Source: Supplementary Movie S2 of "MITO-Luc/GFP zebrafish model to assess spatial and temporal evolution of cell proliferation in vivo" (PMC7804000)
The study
The authors make transgenic zebrafish in which a mouse cyclin B2 promoter fragment, regulated by the transcription factor NF-Y, drives firefly luciferase and GFP. They test whether these reporters can be used to follow cell proliferation in living embryos and adults.

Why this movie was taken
It is part of the basic description of GFP in unmanipulated embryos. One living MITO-Luc/GFP1 embryo (the line with multiple transgene copies), 19 h post fertilization at the start, is held in low-melting agarose with tricaine anaesthetic and filmed by confocal microscopy. Single panel; green is GFP, intended as a reporter of proliferating cells. GFP is long-lived (cited half-life about 26 h), so signal can outlast promoter activity. One image every 25 min for about 15 h; the printed clock (bottom right, in s or Ks) appears to run from 0 to about 55,500 s. No scale bar is given. No structures are labelled.

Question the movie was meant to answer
Where is GFP signal found in the embryo, and how do the signal and the embryo's form behave over the recording?

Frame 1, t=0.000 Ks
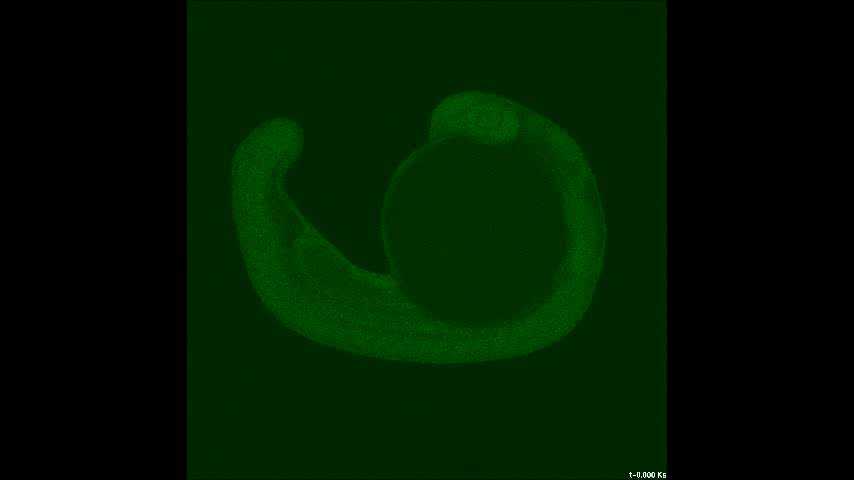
This late-segmentation zebrafish embryo is building its body around a yolk cell that feeds it: the head and trunk wrap the yolk, while the tail bud, a pool of progenitors, extends the axis backward. Many cells in such an embryo normally still divide, and as they approach mitosis they make cyclin B2, which partners with CDK1 to drive entry. NF-Y activates this gene through CCAAT boxes, so the transgene should make GFP wherever cells are cycling. Because GFP lasts about a day, each tissue's signal sums recent promoter activity and inheritance by daughter cells, rather than marking cells dividing at this moment.

At about 19 h, the reporter is weak but spread through nearly the whole embryo proper, from the head along the trunk to the blunt tail tip. The eye rudiment is brightest, with roughly a fifth more signal than the trunk, and already shows a darker circle around a rounded centre, probably the lens inside the forming cup. The tail has lifted off the yolk and curls ventrally, beyond the tapering yolk extension. The yolk ball is dim but not empty, at about a third of the tissue signal above background, inside a brighter thin rim that is probably its covering cell layers. Yolk contains no dividing cells, so its glow is probably autofluorescence or scattered light, and without a non-transgenic control the same could add to the signal in tissues.

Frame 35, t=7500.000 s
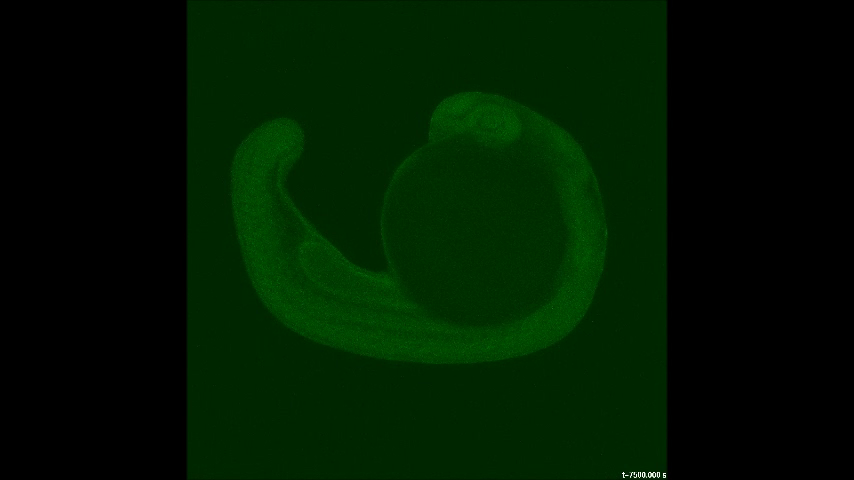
By about 21 h, the embryo is refining its head while its outline stays fixed. The eye keeps its retina-like ring around a rounded centre, probably the lens, and the whole eye has begun to slide backward by roughly a tenth of a lens diameter without yet lengthening. In other zebrafish embryos at this age, retinal progenitors flow around the cup's rim, and this flow continues when division is blocked (PMC4337729), so eye reshaping here need not mean that cells are proliferating. The groove between eye and forebrain is becoming darker, and the lengthwise bands in the trunk and the rounded end of the yolk extension are easier to see, though some of this clarity comes from reduced image noise.

GFP does not rise. Signal over the embryo falls by about 5%, close to what a 26 h half-life would remove in two hours without any new synthesis, so ongoing production is not required; bleaching could also hide a small gain. The eye loses slightly more than the trunk. The tail remains curled and does not measurably extend, perhaps because agarose restrains it or development is slow under these conditions.

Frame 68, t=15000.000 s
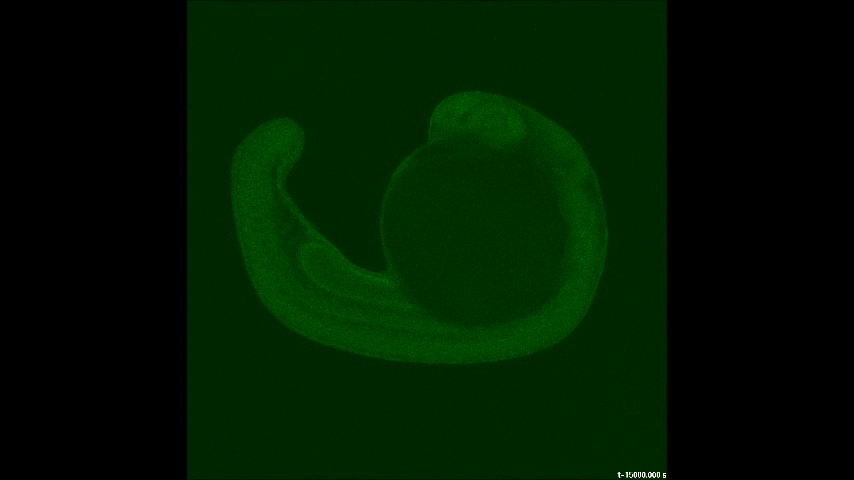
The embryo keeps remodelling its head by about 23 h, while its trunk and tail hold the same form. The eye slides backward and slightly toward the yolk, and it now also lengthens by about 5%, because its rear edge advances faster than its front edge. Growth of the cup explains that better than a rigid tilt of the head, which would not spread the edges apart so steadily. The groove separating eye from forebrain deepens, so the two rudiments are becoming more distinct.

The reporter-bearing boundary around the yolk extension stands out more clearly. It probably represents the thin cell layers wrapping the yolk, although a slight focal shift could sharpen it. The extension keeps its thickness.

The tail is the surprise: free embryos at standard temperature lengthen and straighten markedly over these hours, yet this one stays curled. That strengthens the case for restraint by agarose, slowed development, or both. GFP over the whole embryo stays level, but the eye's lead over the trunk narrows from about 11% to 7%. There is no new hotspot, so the reporter gives no evidence of a local burst of proliferation, though its stability would blunt brief changes.

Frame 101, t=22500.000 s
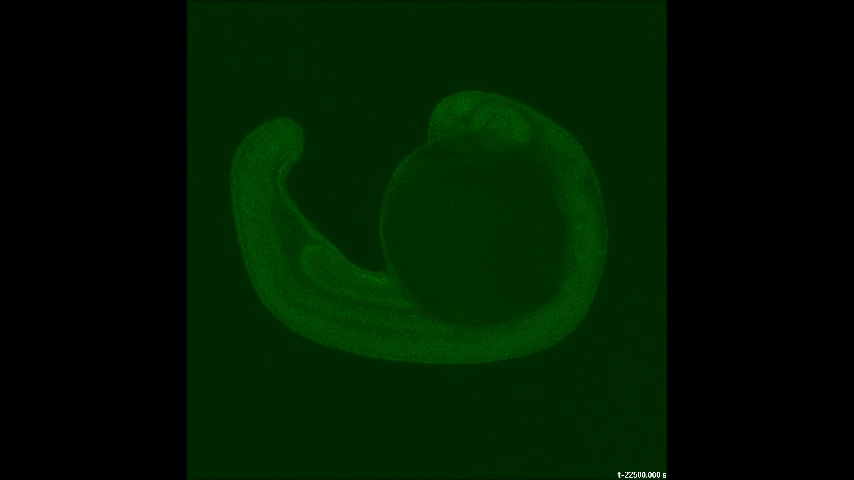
The eye takes on a new shape by about 25 h: its retina-like ring becomes a C around the lens, open on the side facing the yolk and forebrain. This opening lies where the optic fissure forms, the ventral cleft through which vessels and mesenchyme later enter the eye. In other zebrafish embryos the fissure arises as retinal tissue flows into the ventral cup over the hours after 19 h (PMC6395882). A moving optical section could also thin this side, but the eye lengthens by a further 4 to 5% and slides backward without interruption, which favours real cup growth.

The axis does not change. The tail curls at the same place and adds no visible length, whereas free embryos at standard temperature would be much straighter. Agarose restraint is a good candidate, because a head that is still reshaping argues against a general stop in development.

GFP still fills the embryo proper, without a hotspot, but the eye has now dimmed to the level of the trunk. With a 26 h half-life, even a promoter silent since the start would leave roughly 85% of the protein, so persistent signal cannot show that cells are still dividing.

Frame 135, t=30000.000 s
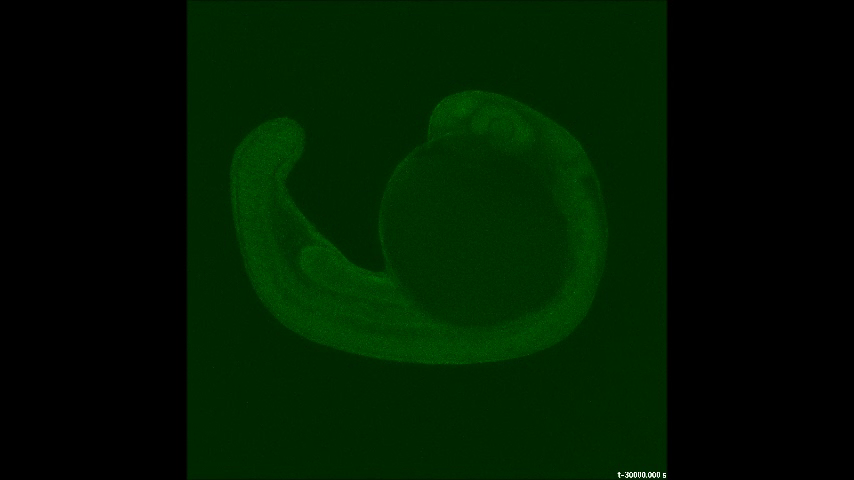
At about 27 h, the embryo's eye is an open cup: a C of probable retina surrounds a clearly bounded lens, with the gap still on the yolk-facing side where the optic fissure belongs. The eye has lengthened slightly more and its lens has moved steadily backward, while the forebrain in front stays bright behind a deep groove. The persistence of this C, alongside continuous displacement, supports cup and fissure formation over a passing change of section.

Farther back, a dark wedge at hindbrain level lies just beneath the thin dorsal surface and tapers toward the trunk. It has been present since the start and is only slightly crisper now. It is probably the hindbrain ventricle under its thin roof, since zebrafish brain ventricles inflate from about 18 h (PMC2789765); fluid would carry little GFP. Along the tail's dorsal margin, a thin surface layer is set off from the muscle beneath by a dark line, perhaps the median fin fold or skin.

The tail keeps its curl and length, so elongation remains blocked or strongly slowed. GFP falls by about 4% over the embryo, and more in the eye, now about 7% dimmer than the trunk. About 80% of the starting protein would survive eight hours without synthesis, so the overall signal cannot reveal whether the promoter is active.

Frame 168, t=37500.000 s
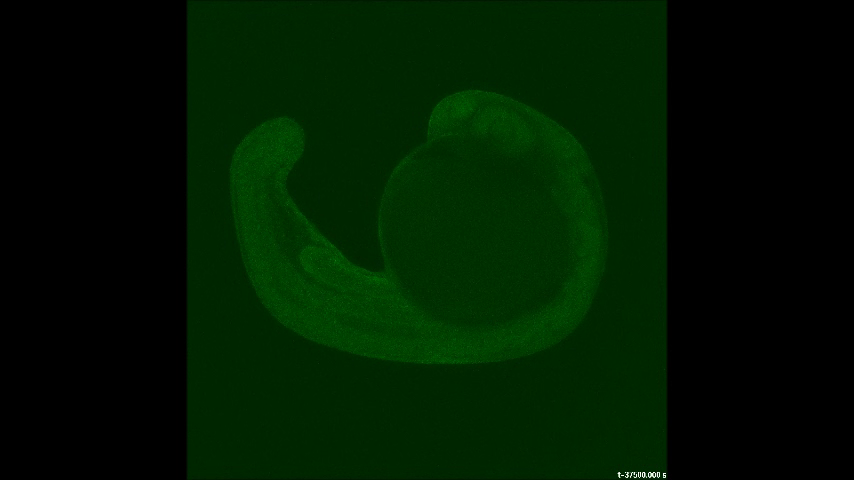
At about 29 h, the embryo holds its outline while tissues inside it rearrange. The yolk extension starts to thin, losing about 12% of its width as the dark line along its dorsal side moves toward the ventral surface and trunk tissue occupies the space. In free embryos the extension also slims with age, so this may be normal modelling of the trunk, though a drifting section could contribute. In the tail, a dark lengthwise band begins to separate tissue layers, probably the axial tissues becoming distinct. The lens stays outlined inside the eye, whose growth in length has nearly stopped. The dark hindbrain wedge persists, as expected of a ventricle.

The tail keeps its curl and length. Internal change inside an unchanging outline fits a body held by gel better than an embryo that has stopped developing.

GFP is now diverging between regions. The eye falls to about 86% of the trunk while the forebrain barely changes, so even decay or bleaching across the embryo cannot be the whole explanation. Greater depth, pigment or dilution by growth could add to the eye's loss. A short strip of the dorsal trunk surface brightens slightly, probably skin or fin fold seen edge-on.

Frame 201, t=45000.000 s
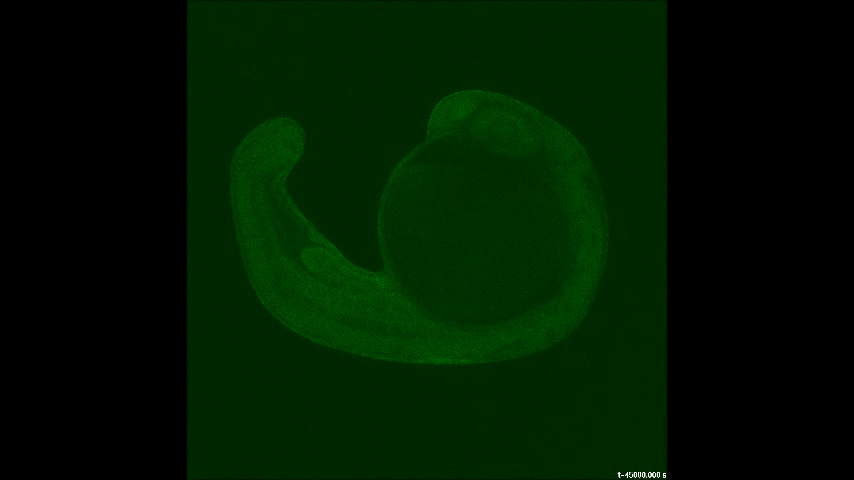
At about 31.5 h, the embryo opens a distinct space beneath its head. A dark crescent with a sharp lower border now separates the head from the yolk, and its signal drops from near that of the yolk to about three-quarters of it, while the yolk ball's centre hardly changes. It is probably a fluid-filled space of the future pericardial region, where few cells carry GFP. Shadowing by the head is less likely with so sharp a border, though no heart can be made out.

The yolk extension loses about another 14% of its width and its tip draws back slightly, while the tissue dorsal to it becomes more evenly bright. Its former dim core has filled in, probably because the section now grazes the covering cell layers. The retina and lens remain nested and keep nearly the same size and position.

The tail shows no growth or straightening. GFP continues to fall slowly in trunk, tail and most strongly in the eye, now about 80% of the trunk. By contrast, the strip along the dorsal trunk surface brightens by about 14%. That could be skin or fin fold turning edge-on; local new synthesis is possible but unsupported. About 72% of the starting protein would survive 12.5 h without synthesis, so persistence shows neither division nor promoter activity.

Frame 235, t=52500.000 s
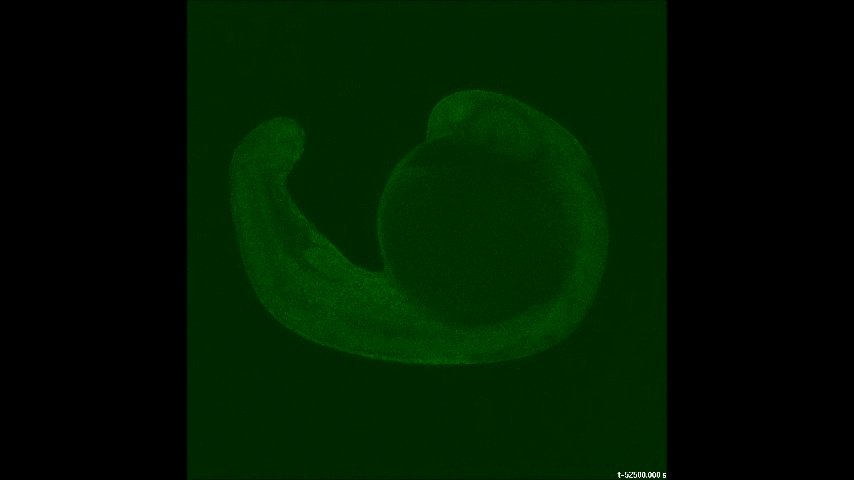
The embryo reaches about 33.5 h with its outside form unchanged and its inside still shifting. The tail keeps the curl and length it had at the start, whereas free embryos of this age at standard temperature have a straightened trunk and a long tail. Zebrafish tailbuds imaged for long periods are deliberately cut free of agarose so that they can grow (PMC13096779), so an enclosing gel is a likely cause here; cold, anaesthetic or light may also have slowed development.

The yolk extension narrows by about another 10% and the trunk tissue above it takes up more room. The crescent beneath the head stays open. The eye's lens and retina remain nested but dim further, to about three-quarters of the trunk signal. The reporter-bearing strip along the tail's inner bend persists and becomes beaded. Along the dorsal trunk, small dark spots interrupt the reporter; they could be young pigment cells blocking light, which normally appear in the second day, but nothing here identifies them.

GFP falls by about 4% over the embryo, near the 5% expected from decay alone. About 68% of the starting protein would survive 14.6 h without synthesis, so the reporter maps where GFP was made or inherited, and cannot show that division continues.

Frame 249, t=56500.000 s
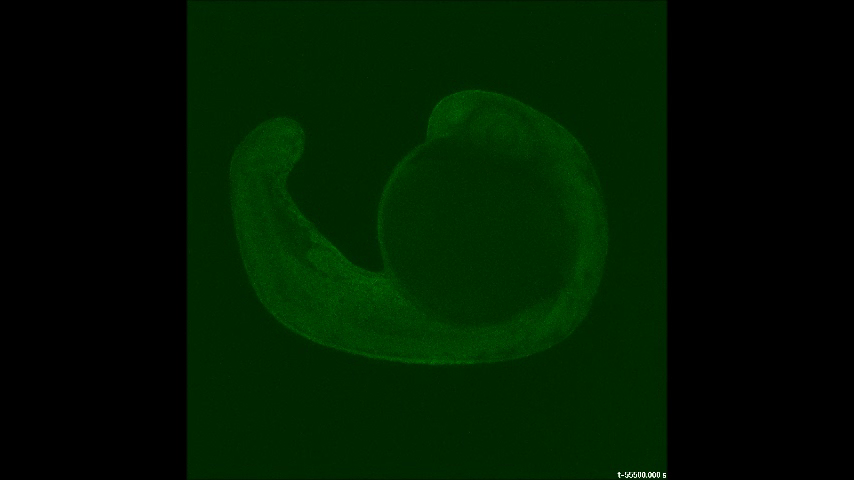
The embryo ends the recording, at about 34.4 h by the printed clock of 55,500 s, with its outline as it was at 19 h: the tail tip and back have not moved measurably. The yolk extension, by contrast, continues to thin and is now about 40% narrower than at the start, with denser reporter-bearing tissue between it and the trunk. The line at its tip softens as this tissue closes around it. The eye rings persist, faintly, and the crescent beneath the head remains open. The strip along the tail's inner bend is still there.

The intact contours and smooth yolk show no gross tissue breakdown, although slow imaging without visible heartbeat or cell divisions cannot establish how healthy the cells are.

GFP remains weak but widespread through head, trunk and tail, with the yolk interior dim. The embryo as a whole retains about 77% of its starting signal, not far from the 66% that would survive 15.4 h without synthesis, given that displayed brightness may not be strictly proportional to GFP. The losses are uneven: about 50% in the eye, 20 to 25% in trunk and tail, and 12% in the forebrain. The movie therefore supports broad reporter distribution, but does not track changing proliferation.

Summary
Cycling cells normally raise cyclin B2 before mitosis, and NF-Y activates its promoter. The transgene couples that activity to GFP, which outlasts the division that produced it and passes to daughter cells. At the start (19 h), the embryo already carries weak GFP through head, trunk and curled tail. The eye is brightest, and the yolk interior is dim, at about a third of the tissue signal.

Inside a fixed outline, development continues. From 0 to about 40,000 s (19 to 30 h), the eye slides backward and yolkward by about three-quarters of a lens diameter and lengthens by about 15%. By 22,500 s (about 25 h), its retina forms a C around the lens, probably with the optic fissure on the yolk side. After 30,000 s the yolk extension thins by about a third, and between 37,500 and 45,000 s a dark space opens beneath the head. These changes run steadily in one direction, which fits morphogenesis better than random drift of the section.

The tail never visibly lengthens or straightens. GFP falls by about 23% overall, most in the eye.

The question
The movie answers this partly. It clearly locates the signal: GFP-channel signal is broad in the embryo proper and much weaker in the yolk ball, which has a brighter thin rim, throughout 0 to 55,500 s. Without a non-transgenic control, autofluorescence may contribute.

Form is also clear: the outer contour is nearly unchanged, while eye, yolk extension and the space beneath the head remodel. Signal over time is a slow, uneven decline, with no rise across deep tissues: about 50% in the eye, 20 to 25% in trunk and tail, and 12% in the forebrain. The overall loss resembles decay of a stable protein with little replacement, but bleaching, depth and display scaling prevent any conclusion about when or where cells divided.

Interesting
First, the axis does not extend over 15 h although the head keeps developing. A surrounding gel is the simplest explanation, since tailbud imagers cut the tail free of agarose to let it grow (PMC13096779); slowed development may add to it. I am confident of the missing growth, less so of its cause. Siblings with the tail freed, unmounted siblings and temperature logging would separate these.

Second, the eye goes from about 18% brighter than the trunk to about 25% dimmer, while the forebrain keeps most of its signal. Even decay or bleaching cannot produce that difference. Dilution in a growing retina, retinal pigment, or sinking deeper into the sample could. I am confident of the difference, not its cause. Z-stacks with a constitutive fluorescent control, pigment-free embryos and EdU or phospho-histone H3 staining would decide. If dilution is right, a growing tissue could look dimmer in this reporter.

Third, a strip of the dorsal trunk surface brightens by about a quarter between 30,000 and 45,000 s while deeper tissue dims. It may be skin or fin fold seen edge-on, or local new GFP. My confidence in the cause is low. An epidermal marker and a short-lived GFP would help.

